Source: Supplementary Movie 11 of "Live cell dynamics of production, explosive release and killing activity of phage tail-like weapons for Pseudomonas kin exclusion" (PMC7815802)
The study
The authors use live-cell imaging and deletion mutants to study R-tailocins, phage tail-like particles encoded by the soil bacterium Pseudomonas protegens CHA0, and test what they do when CHA0 meets a close relative, P. protegens Pf-5.

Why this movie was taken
It is one of a set comparing CHA0 variants mixed with Pf-5. Here CHA0 is the mutant Δtail1ΔmyoΔsiph (label "Dtail1DmyoDsiph (T2)"), which keeps only tailocin #2 among its four viral particle loci. CHA0 was treated with mitomycin C (3 µg/mL, 30 min), a DNA-damaging agent used to induce tailocin production, washed, mixed with Pf-5 and placed on an agarose patch at 22 °C. Pf-5 carries mTurquoise2 (blue); CHA0 is unlabelled (dark grey). Tailocins are not labelled. Left: phase contrast with the blue signal overlaid; right: blue fluorescence alone. Images every 5 min for about 8 h; the printed clock (90 to 565 min) is taken to be time post induction, as in the sister movies. Scale bar presumably 5 µm, as in those movies. Any white arrows were added by the authors.

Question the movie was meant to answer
What happens to the CHA0 cells and to the Pf-5 cells around them over time, when CHA0 can make only tailocin #2?

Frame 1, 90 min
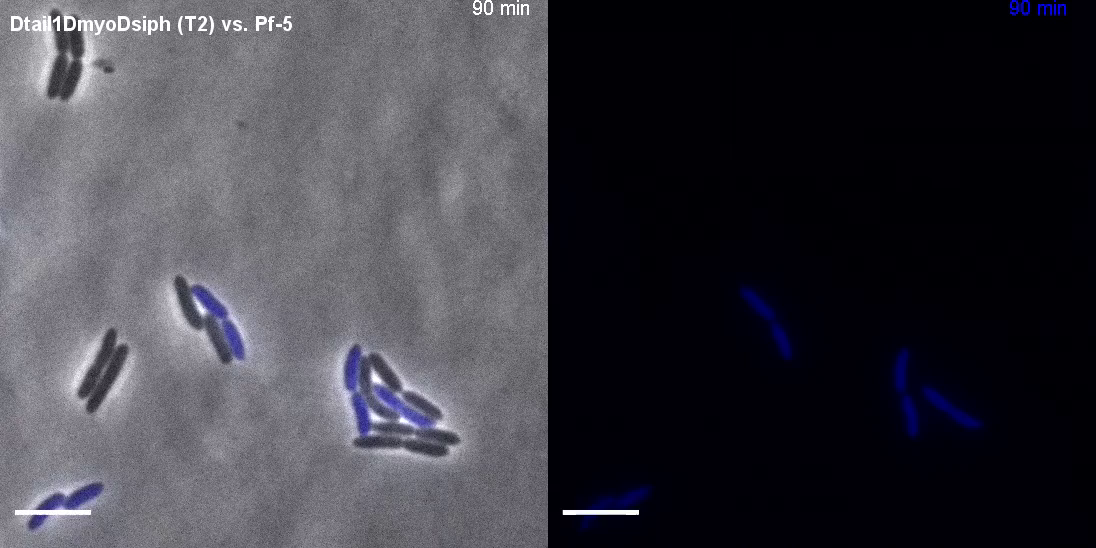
Two closely related soil bacteria share this agarose patch: unlabelled CHA0, primed to make a weapon, and Pf-5, its potential target, marked by cytoplasmic mTurquoise2. In related pseudomonads, mitomycin C damage activates RecA, which relieves repression of tailocin genes. The cell assembles contractile, DNA-free tail particles in its cytoplasm, but has no secretion route for them. Phage-type holin and endolysin open the envelope, so release kills the producer. A freed R-tailocin binds surface sugars, usually LPS, on a susceptible cell, contracts, and drives its tube through the envelope, collapsing the membrane potential. With only tailocin #2 left, this mutant tests whether that one locus can support both producer lysis and killing of Pf-5.

At 90 min neither step is visible. CHA0 cells are intact, phase-dark rods, so their envelopes still hold dense cytoplasm; particles may already be assembling inside, but they are unlabelled. Pf-5 cells are also intact and retain mTurquoise2, and end-to-end pairs, one still joined at a narrow waist, suggest recent or ongoing division. The strains touch in two mixed groups, while one CHA0 pair, a CHA0 foursome and a Pf-5 pair stand apart, allowing near and distant effects to be compared.

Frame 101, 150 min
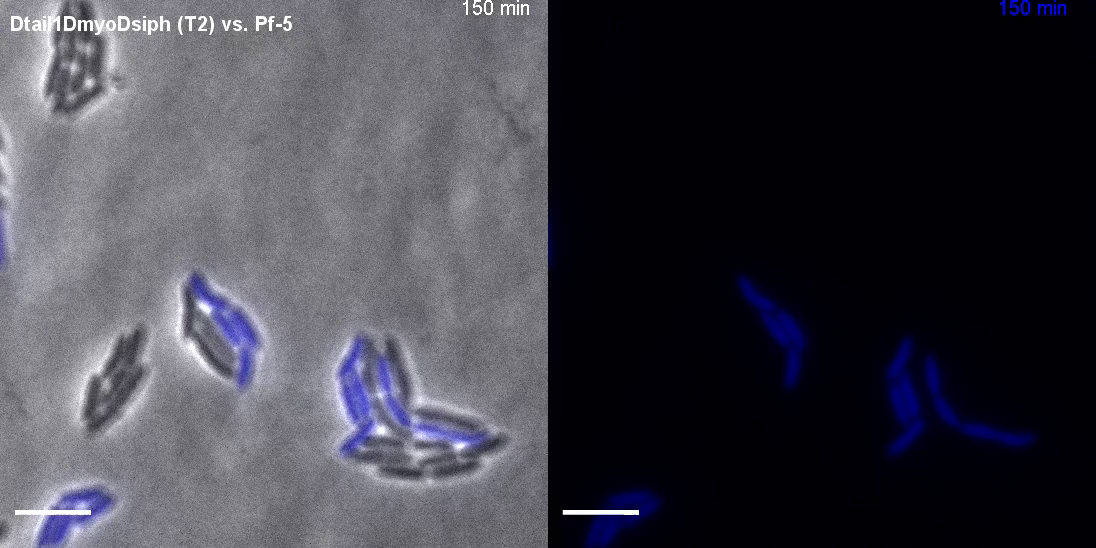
Both strains are still growing and dividing, so the system remains in the phase before any visible lysis or killing. The isolated CHA0 pair becomes five or six cells and the foursome a tighter cluster of roughly twice as many, while Pf-5 pairs in contact with CHA0 reach about four cells. Both populations thus at least double in an hour, bending and sliding past one another as they elongate.

CHA0 division is uneven, however. In the isolated pair, one cell divides by about 100 min and its two daughters do not divide again, while its partner divides by 120 min and its descendants divide again around 150 min. Two CHA0 rods wedged end to end between Pf-5 in the larger mixed group also stay undivided. Some cells may therefore be held in an SOS division block while kin have escaped it, though this does not show which are assembling tailocin #2.

One CHA0 cell beside Pf-5 in the smaller group pales from about 100 min, clearly by 115 min, while the dark CHA0 rod against it stays dark. Defocus is thus unlikely, and it may be losing cytoplasmic density, although it keeps its rod outline. Pf-5 retains mTurquoise2 and keeps growing even against CHA0, so contact alone is not harming it.

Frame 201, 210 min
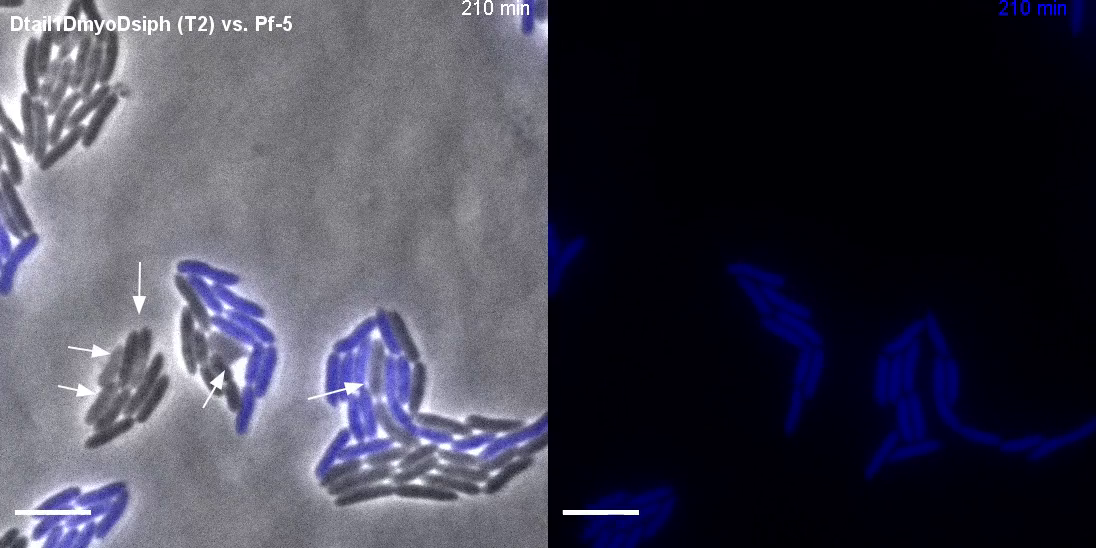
A subset of CHA0 cells is now losing its cytoplasm, the first good evidence of producer lysis. In the isolated CHA0 cluster, a flagged cell that is dark until about 190 min pales and loses its crisp rod edge by 205 min, and two other flagged cells fade by 210 min. Two of these three are the daughters that had not divided since about 100 min, so arrest seems to come well before lysis. The pale CHA0 cell beside Pf-5 never recovers and also never divides: it remains a grey rod until 205 min, then abruptly spreads into a broad grey remnant by 210 min, as if its wall had given way. Another grey, undivided CHA0 cell is flagged among Pf-5 in the larger group.

Fading within about 10-15 min, or collapse between two frames, fits envelope failure, probably by holin and endolysin from the tailocin cluster. Lethal DNA damage alone remains possible, but lysis in the isolated cluster argues against a need for Pf-5 contact. Other CHA0 cells keep dividing, so commitment is heterogeneous.

Pf-5 beside the remnant keeps mTurquoise2 and multiplies to about eight cells; if tailocin #2 has been released, killing is not yet visible.

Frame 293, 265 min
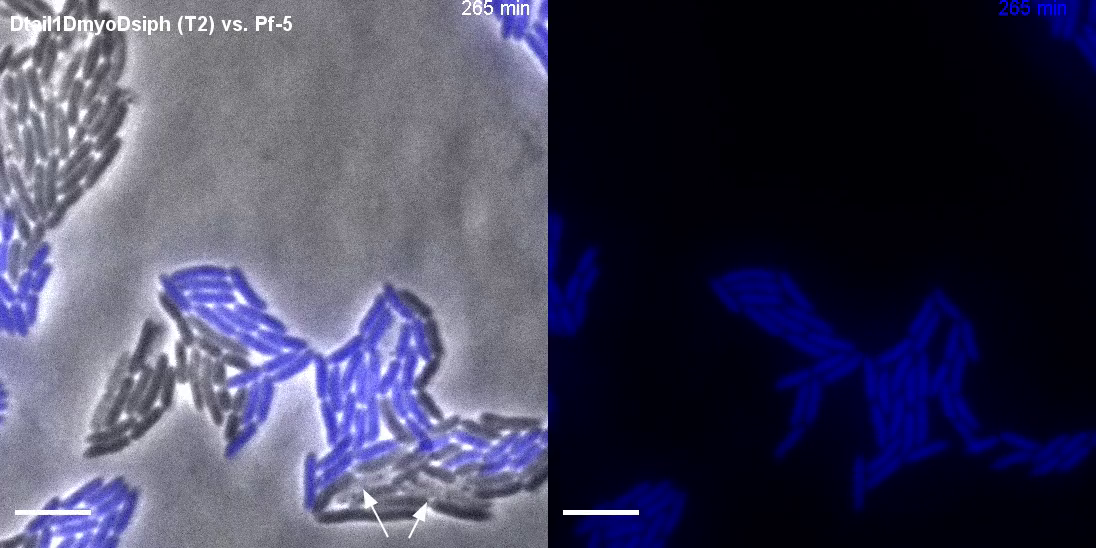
CHA0 lysis is spreading cell by cell while neighbouring kin keep growing, so tailocin #2 producers seem to commit at different times. The flagged grey CHA0 cell sandwiched between Pf-5 rods in the larger group loses its dense cytoplasm mostly between 225 and 240 min, leaving a clear, rod-like pocket without mTurquoise2. In the layer below this Pf-5, CHA0 cells pale from about 235 min and by 265 min are ghostly, granular remnants beside still-dark rods. A pale, granular patch also opens inside the large CHA0 colony by 220-240 min, away from Pf-5. The remnant in the smaller group lingers as a grey wedge until about 235 min, is gone by 240 min, and living cells close into its space. Debris is not always cleared so fast: ghosts still lie along one edge of the formerly isolated cluster.

Pf-5 gives no sign of being killed. Rods lining the new pocket, directly against an emptied CHA0 cell, keep their mTurquoise2 and shape, and Pf-5 overall nearly doubles as the two groups grow into contact. Continued growth argues against membrane depolarisation, which in other R-tailocin systems follows binding within minutes. Too few particles, slow diffusion or poor receptor binding could explain this; lysis alone does not prove active tailocins were released.

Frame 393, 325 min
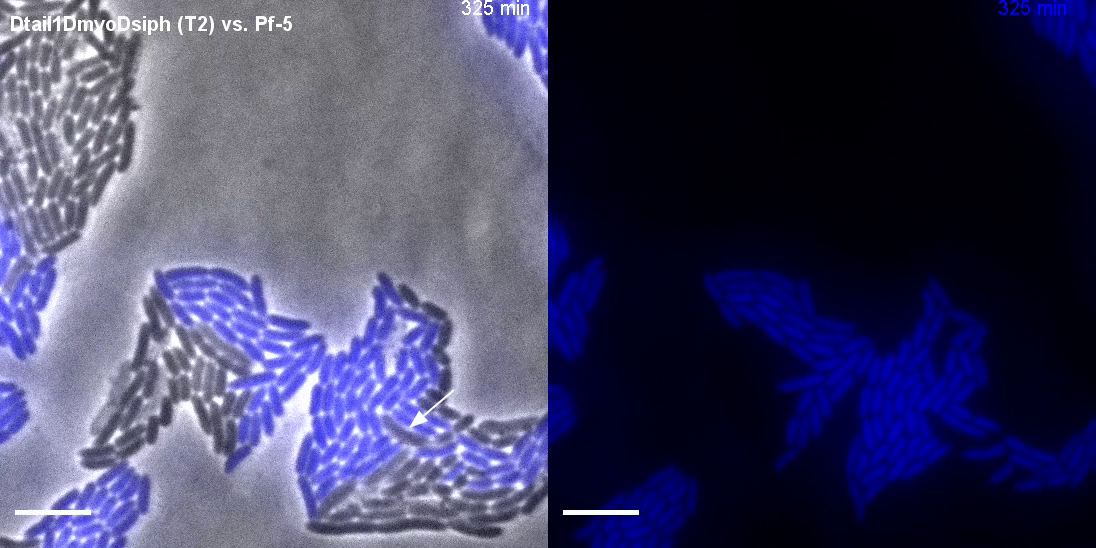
CHA0 lysis leaves shrinking remnants while Pf-5 keeps growing through the places where tailocin #2 should be most concentrated. The ghostly CHA0 remnants under the larger Pf-5 block shrink over this hour as surviving CHA0 rods divide and close around them. From about 315 min a grey CHA0 cell wedged among Pf-5 is flagged. It can be followed back as an unlabelled rod from the start, so it is not a Pf-5 cell that lost its marker. It has been grey and undivided for over three hours and does not pale further here, so it may be a late producer that has not yet opened. Long, broad, grey CHA0 cells also sit undivided along the Pf-5 border in the smaller group, perhaps in the same state.

The central Pf-5 block expands by roughly half, less than in earlier hours, but its cell number about doubles because the rods shorten from about 3 to 2 µm. Division is thus outpacing elongation, an early sign of slowing growth. Cells bordering the remnants and the clear pocket keep their rod shape and mTurquoise2. Sustained division an hour after neighbouring lysis makes slow diffusion a weaker explanation; failed receptor recognition, too few particles or inactive particles remain possible. This movie cannot separate them.

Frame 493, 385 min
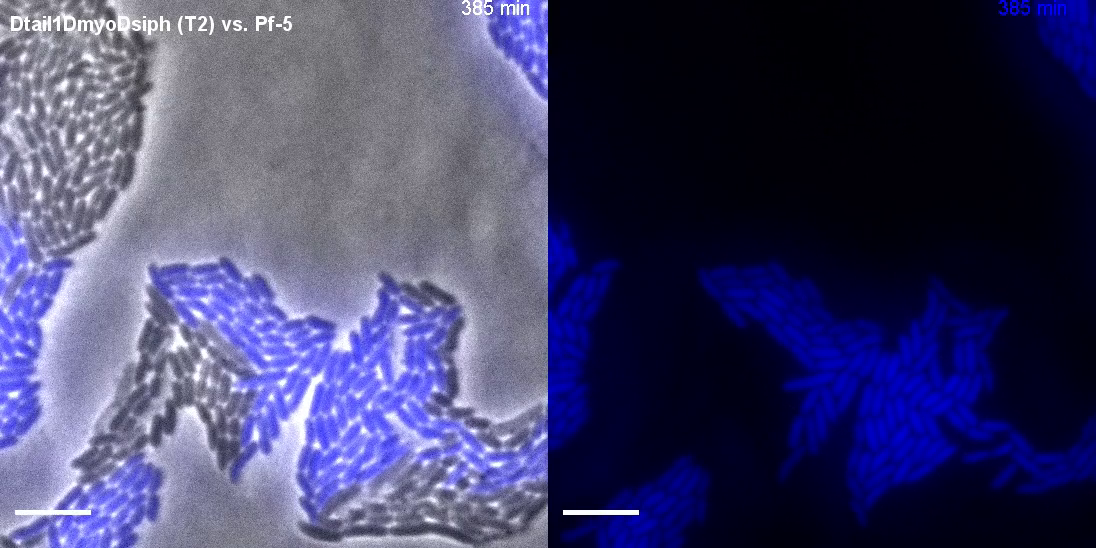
The flagged CHA0 cell wedged among Pf-5 finishes lysing. It is still a recognisable grey rod at 335 min, is nearly transparent by 340 min, and has no distinct outline by 355 min. The final loss of dense cytoplasm therefore fits within about five minutes, although the cell had been grey and undivided for hours; abrupt emptying after a long wait fits holin-triggered endolysin attack on the wall, though the enzymes are not seen. Its place does not close: a forked gap without mTurquoise2 remains among the Pf-5 rods, as does the clear pocket left by the CHA0 cell that emptied about 100 min earlier. Pf-5 cells lining both keep their marker and rod shape through 385 min, again giving no sign of killing.

No comparable new lysis is clear, and the pale spaces in the large CHA0 colony fill with dark rods, so the induced fraction may be nearly spent. The long grey CHA0 rods along the Pf-5 borders persist without emptying. Both strains spread much more slowly: Pf-5 expands by only about 13% this hour, against nearly twofold per hour before 265 min. Because CHA0 and Pf-5 share this, crowding or nutrient or oxygen limitation is more likely than tailocin damage.

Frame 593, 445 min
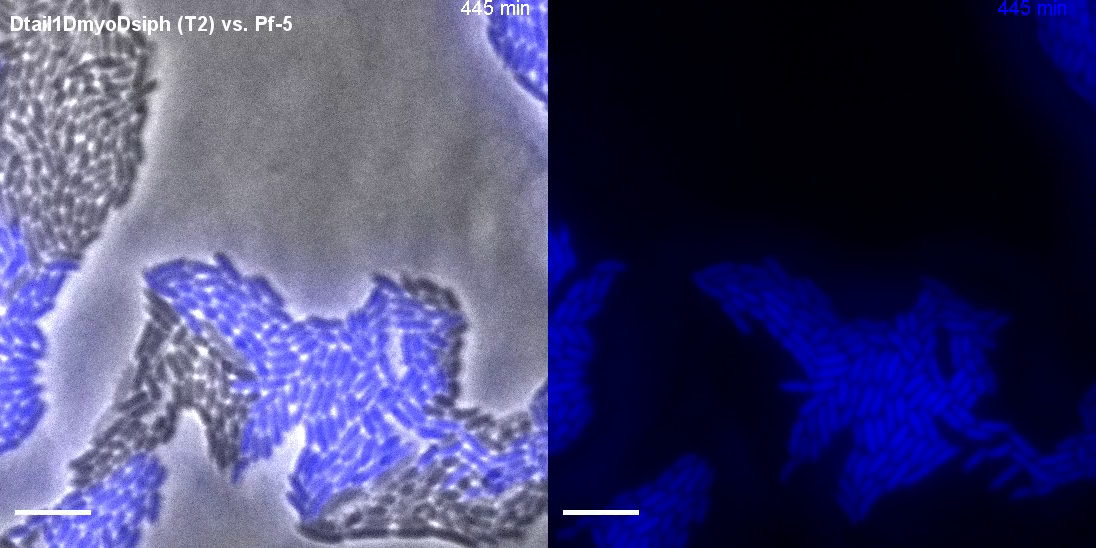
Both strains are approaching a growth standstill, with no clear new CHA0 lysis and still no visible Pf-5 killing. The outer colony margins barely advance: Pf-5 gains about 8% in area over the hour and the edge of the large CHA0 colony moves about half a micrometre. The remaining growth mostly fills internal space: two Pf-5 lobes press together and progressively close the cleft between them, while CHA0 rods pack more tightly. Many cells of both strains look short, which fits division continuing as elongation slows, although some CHA0 profiles turn round and dark, as expected if rods tilt upright under crowding. In other bacteria, nutrient limitation produces reductive division; here limited nutrients or oxygen are probable causes.

Pf-5 bordering CHA0 keeps its rod shape and mTurquoise2. However, a retained marker alone cannot exclude membrane depolarisation, and slowed growth makes this late period a weaker test than the earlier doublings. The pale, narrow pocket without mTurquoise2 among Pf-5 cells is the site of the CHA0 cell that emptied at about 225-240 min. It has stayed open for over three hours while the Pf-5 rods lining it divided, so those cells have survived direct exposure to that cell's contents.

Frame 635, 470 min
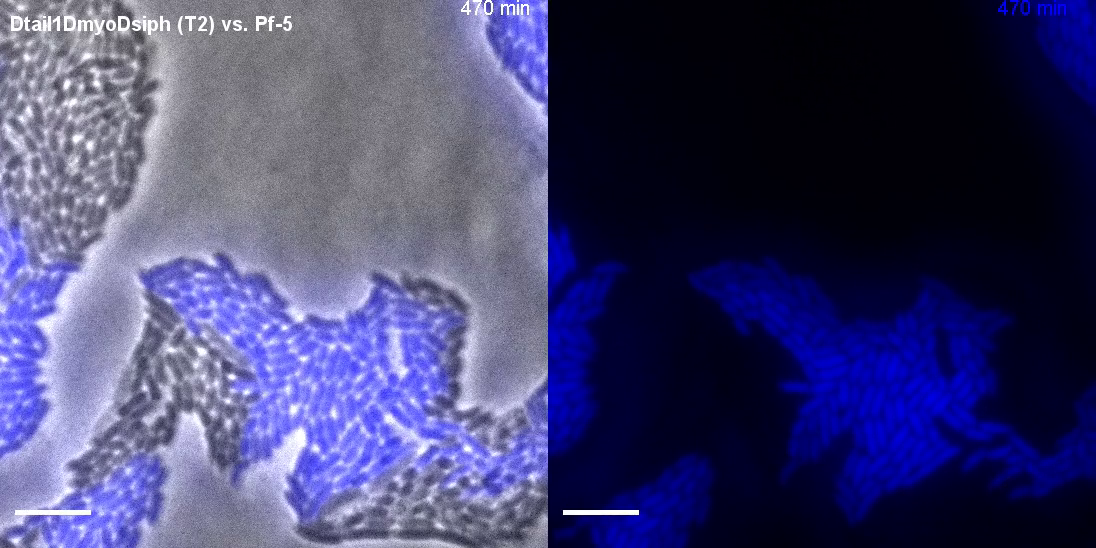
Both strains are now almost at a standstill: over these 25 min the colony margins and the CHA0-Pf-5 borders barely move, Pf-5 gains only a few percent in area, and individual cells stay essentially in place. No CHA0 cell clearly pales or empties, so no further tailocin #2 release is evident. The induced fraction is probably spent, although starved cells might also be unable to make the particles and lysis proteins.

The pocket without mTurquoise2 inside the Pf-5 block keeps its rod-like outline and narrows only slightly. Slow growth is not enough to explain its persistence, since it also stayed open while Pf-5 around it was multiplying fast; residual wall or debris, or the way the rods align along it, may keep neighbours from entering. The Pf-5 cells lining it still keep their marker and shape.

Both strains have slowed together, including in the large CHA0 colony, which again points to shared nutrient or oxygen limitation rather than tailocin damage. With so little growth, this interval adds little evidence about whether Pf-5 resists tailocin #2.

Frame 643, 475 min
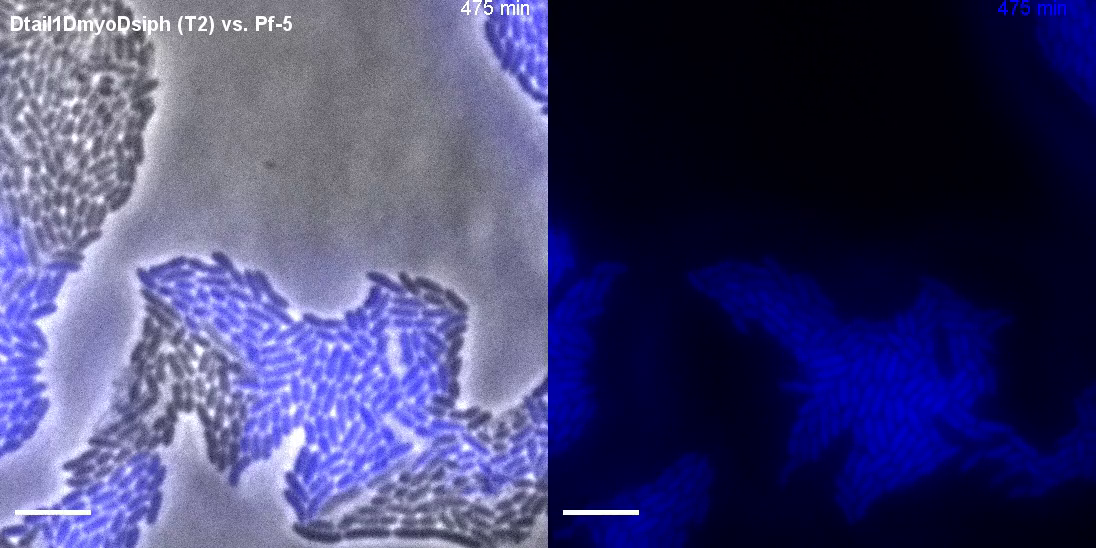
Neither strain visibly changes state in these five minutes: CHA0 and Pf-5 stay packed in the same arrangement, with no measurable advance of their margins or shared borders. The mTurquoise2 signal dims by about 6-7% in Pf-5, but it does so in one step and across the Pf-5 groups, while the phase contrast of both strains shifts too, so refocusing is the likely cause. Envelope failure from tailocin #2 would instead be expected to empty individual cells, probably those closest to lysed CHA0, and Pf-5 cells there keep their rod outlines and marker.

The pocket without mTurquoise2 persists among Pf-5. The outer edge of the CHA0 strand between two Pf-5 groups looks paler and broader at this focus. This pale strip lies where the formerly isolated CHA0 cluster lost cells at about 205-210 min, and it has been there since, so it is probably old ghost material rather than late producers beginning to lyse.

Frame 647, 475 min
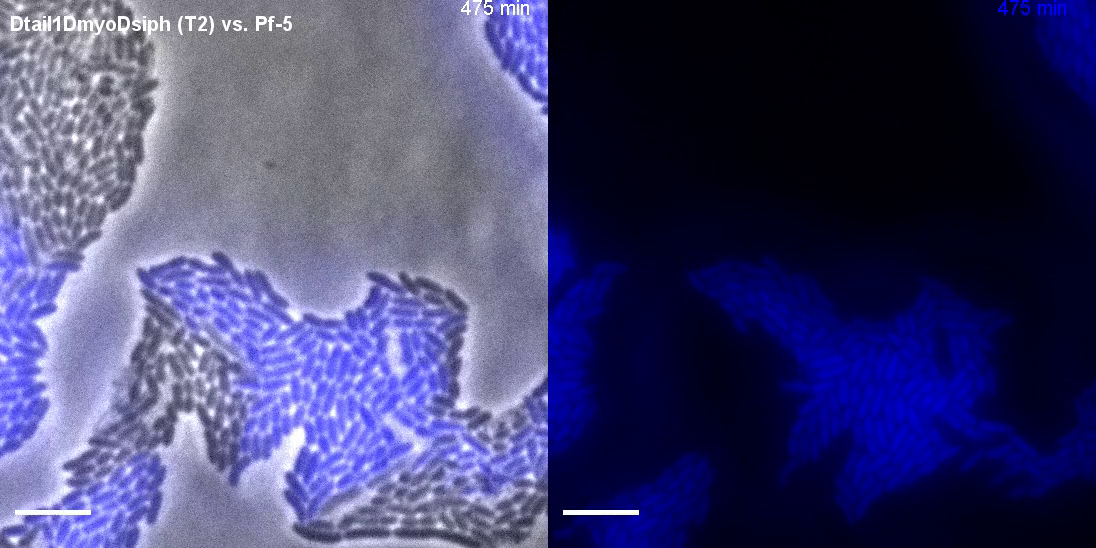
Neither CHA0 nor Pf-5 does anything new here, because the printed clock stays at 475 min and both strains keep the same cells in the same places. This is effectively the same moment, so it cannot count as further evidence of slowed growth or of Pf-5 surviving tailocin #2.

The pale strip along the outer edge of the CHA0 strand between the two Pf-5 groups is likewise unchanged. Its position matches the ghosts left by cells that lysed there hours earlier, so there is no reason to read it as a new lysis event. Pf-5 cells lining the pocket without mTurquoise2 still hold their marker and rod shape.

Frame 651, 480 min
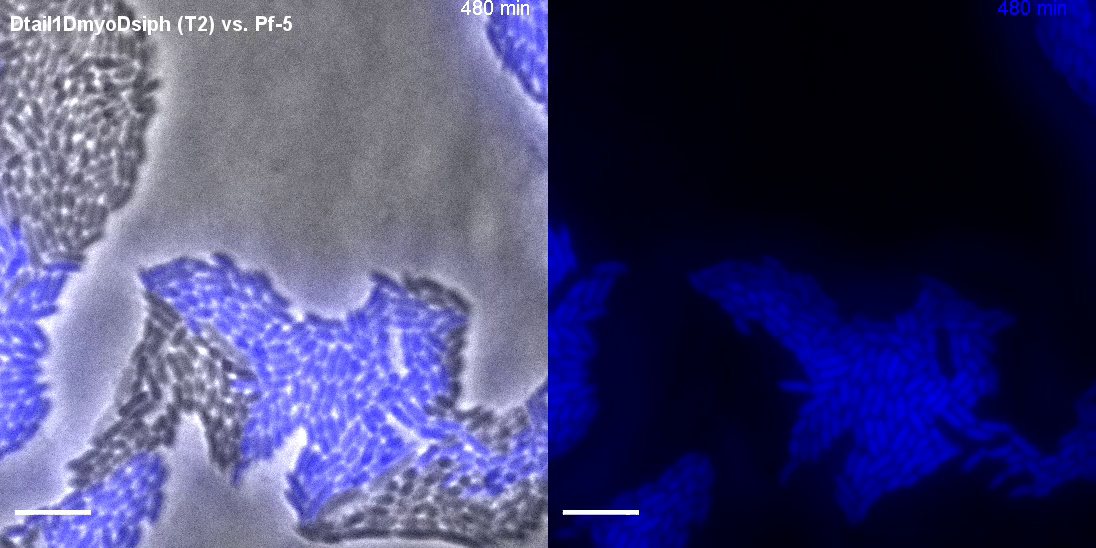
Neither strain shows a new response to tailocin #2 over these five minutes: CHA0 and Pf-5 keep essentially the same packing, margins and borders. Pf-5's mTurquoise2 signal returns to its 470 min level across the groups at once, so the dip at 475 min was a focus effect. Cells emptied by envelope failure could not regain their marker, and new synthesis and maturation of the protein would be unlikely to act so fast and so uniformly. The Pf-5 rod projecting into the CHA0 strand, with CHA0 on its flanks, still holds its marker and shape, as do the cells lining the unlabelled pocket.

Along the outer edge of that strand, living CHA0 rods look dark and distinct again, while the pale ghost strip beside them narrows back to its earlier appearance. Both follow the focus, which supports old debris there rather than producers starting to lyse. The pocket persists, but intact Pf-5 cells do not show whether tailocin #2 is absent, inactive or unable to bind them.

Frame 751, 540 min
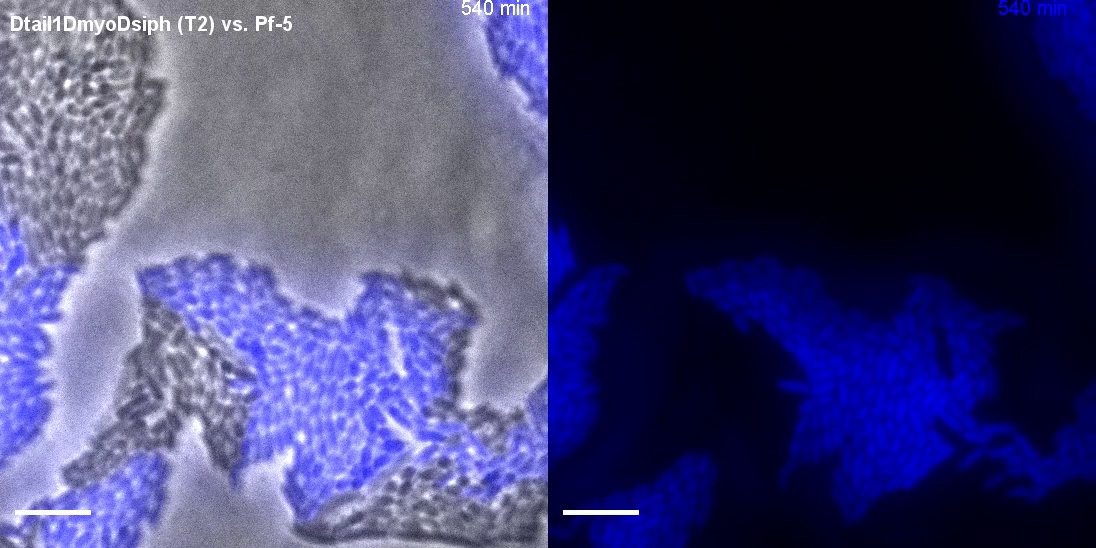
Both strains are still growing, though only slowly. Over this hour the margins of the large CHA0 colony and the main Pf-5 block creep outward by well under a cell width, and Pf-5 gains about 6% in area. The unlabelled pocket also narrows by roughly a quarter as the Pf-5 cells lining it press inward, and the cleft at that block's lower edge partly fills. Limited nutrients or oxygen probably slow growth without stopping it. Because the pocket marks a lysed CHA0 cell, continued growth around it is better evidence than retained mTurquoise2 that tailocin #2 has not disabled those Pf-5 cells.

In the CHA0 strand, some rods near the outer edge become grey and indistinct from about 500-510 min and stay so to 540 min. They do not empty abruptly like the flagged cell, and rods at the strand's lower end blur in the same period, so tilting or stacking under crowding is likelier than late envelope failure. The paler strip outside them is older ghost material. Adjacent Pf-5 keeps its marker and rod shape.

